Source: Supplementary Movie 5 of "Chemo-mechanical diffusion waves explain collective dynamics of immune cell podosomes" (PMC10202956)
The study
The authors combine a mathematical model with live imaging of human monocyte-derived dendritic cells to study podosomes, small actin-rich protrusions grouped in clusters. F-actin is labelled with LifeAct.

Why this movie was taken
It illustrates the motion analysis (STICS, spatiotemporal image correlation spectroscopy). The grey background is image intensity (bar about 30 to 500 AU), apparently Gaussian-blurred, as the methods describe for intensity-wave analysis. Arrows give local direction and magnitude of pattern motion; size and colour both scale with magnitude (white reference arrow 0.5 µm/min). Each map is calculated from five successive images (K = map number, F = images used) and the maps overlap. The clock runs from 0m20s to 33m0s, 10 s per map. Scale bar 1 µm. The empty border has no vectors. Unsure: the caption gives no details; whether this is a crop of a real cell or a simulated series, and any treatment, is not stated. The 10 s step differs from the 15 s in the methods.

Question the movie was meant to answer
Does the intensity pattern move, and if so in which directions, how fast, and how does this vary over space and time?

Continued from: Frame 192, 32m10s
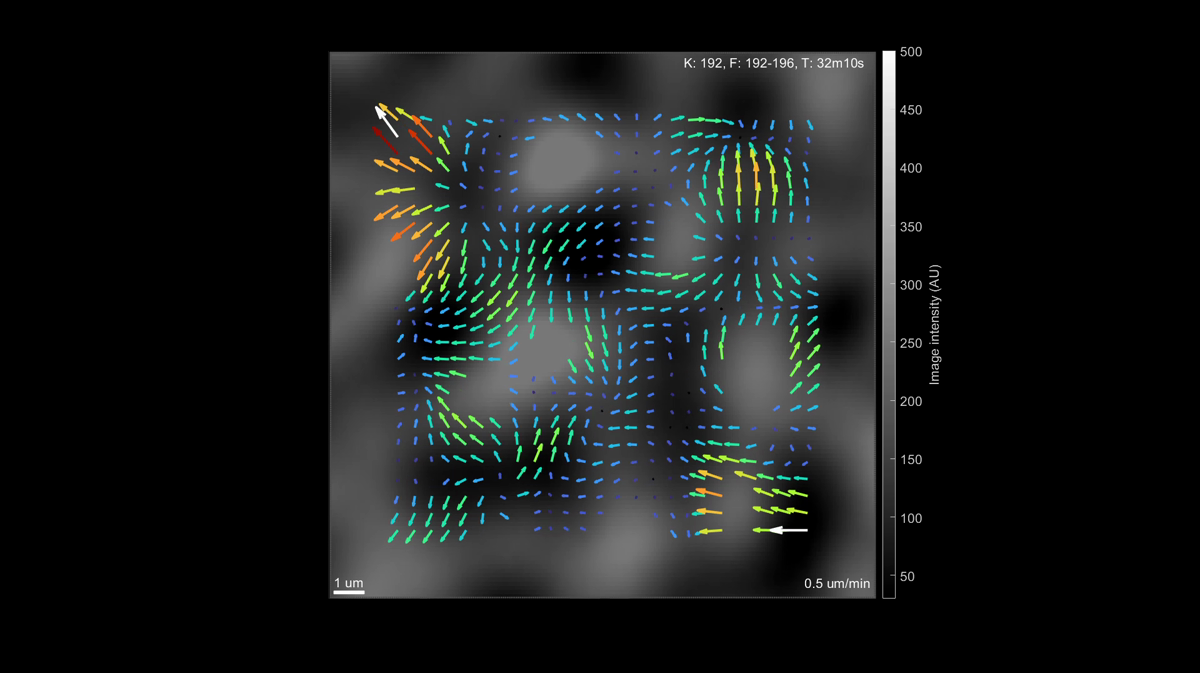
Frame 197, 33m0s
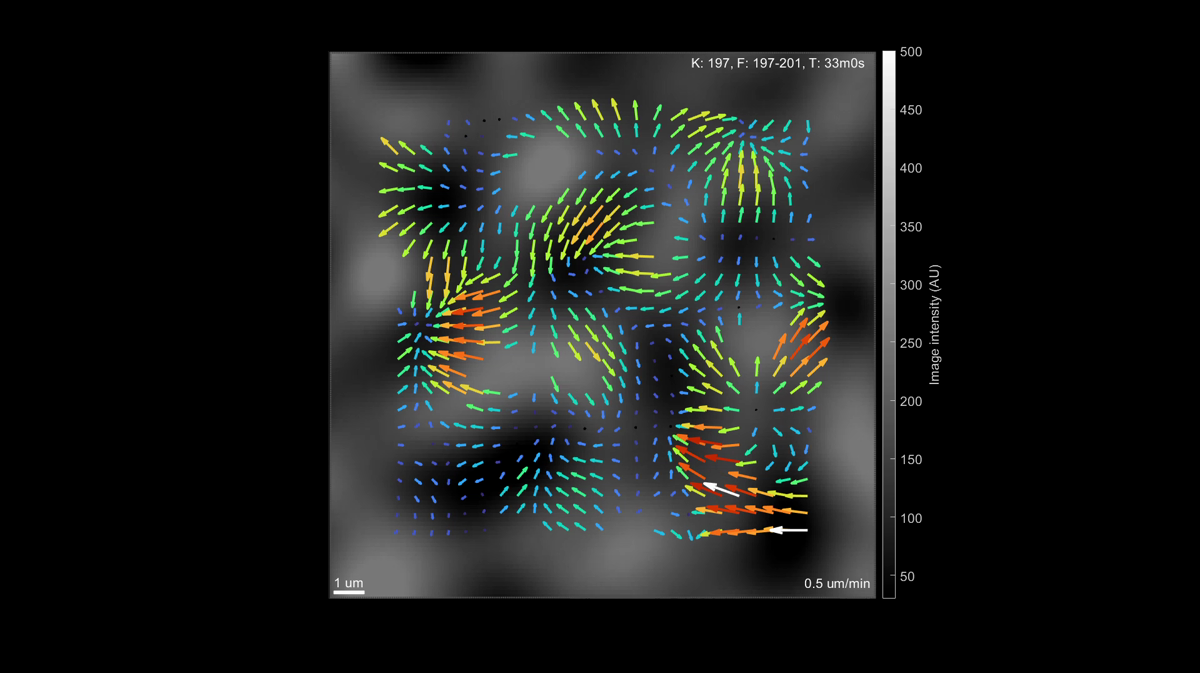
The modelled cluster ends in another rise of motion, with several maxima falling while their neighbours gain. The hole beside the central patch is filling as predicted: its leftward stream climbs from about 0.25 to 0.45 µm/min and meets weaker arrows from above and the left, while the central patch dims. The dark zone above that patch also shrinks, entered from its upper right and right. On the right, a bright patch fades as arrows leave both flanks, and the lower-right leftward stream just exceeds 0.5 beside a deepening hole. Upper left has instead slowed to about 0.3, near the bottom of its cycle. The two end maps share no images, so these changes are not just analysis overlap.

Overall, the simulated pattern moves in domains a few micrometres wide without a shared direction, while nearly every site repeats a cycle of about 7.4 minutes and the mosaic inverts every half cycle. Peak speed has risen from about 0.3 to 0.5 µm/min as the oscillation grows. Coupled oscillation with short-range phase waves fits best; being a model, the movie cannot show what links real podosomes.

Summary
Podosomes grip and probe the substrate, and their core actin oscillates as growth balances actomyosin tension. The movie shows a model of a podosome cluster, not a cell: its intensity matches the random-start simulation of Supplementary Movie 3 image for image. Brightness is the modelled core state, probably height or actin.

Nearly every site rises and falls with a period of about 7.4 min. The mosaic becomes almost its own negative after 3m40s (correlation about -0.95) and returns after 7m20s (0.76 to 0.92), drifting to about 0.45 after two cycles. Bright areas dim as arrows part, and dim areas brighten where arrows meet.

Motion comes in field-wide bursts near 3m30s, 6m50s, 10m30s, 14m30s, 18m50s, 22m30s, 26m30s and 30m00s, with another rising at the end. Each coincides with lowest contrast, because sites change fastest midway between extremes; different parts of the field join within about a minute. Contrast grows about 1.7-fold while fine grain fades, so the model amplifies the coarse oscillation and damps fine noise.

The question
The pattern clearly moves, in every direction, in domains a few micrometres wide with no shared heading. Fastest arrows rise from about 0.3 µm/min at 0m20s to 0.35 at 10m20s, 0.4 at 15m20s and nearly 0.5 at 26m20s, just passing 0.5 at 30m10s, 32m10s and 33m0s. Average speed rises and falls about every 3.7 min.

Locally the oscillation's phase usually shifts smoothly from place to place, so part of the motion is a travelling wave and part a standing oscillation. Peaks often relocate at 1 µm/min or more, faster than the arrows, which understate the phase speed. The movie shows that the analysis finds local wave motion in a simulated field; it cannot measure filament flow or identify what couples real podosomes. Missing arrows are not stillness.

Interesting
1. Do real clusters share this rhythm? The model inverts and returns for several cycles, yet blurred LifeAct in the one cell of Supplementary Movie 1 lost similarity over minutes and did not return near 7 min. Earlier work on dendritic cells found periodic correlated flows attributed to vertically oscillating podosomes (PMC6858452). Real sites may have varied periods. Moderately sure; test with phase maps and site-by-site spectra of longer cell recordings.

2. Why do speed and contrast grow? A noisy start may excite a preferred pattern that the model amplifies and fine scales that it damps. The trend is clear, the cause inferred; run the model longer and with other starting noise to see whether growth saturates, then vary the coupling or myosin term.

3. Gain often closes a low zone from several sides, as at 21m50s, and loss leaves one patch in opposite directions, as at 25m10s. Crossing waves or partly standing oscillations could both do this. Fairly sure of the pattern; in cells, cut inter-podosome filaments while tracking single cores and traction, and ask whether neighbours lose their phase relation.

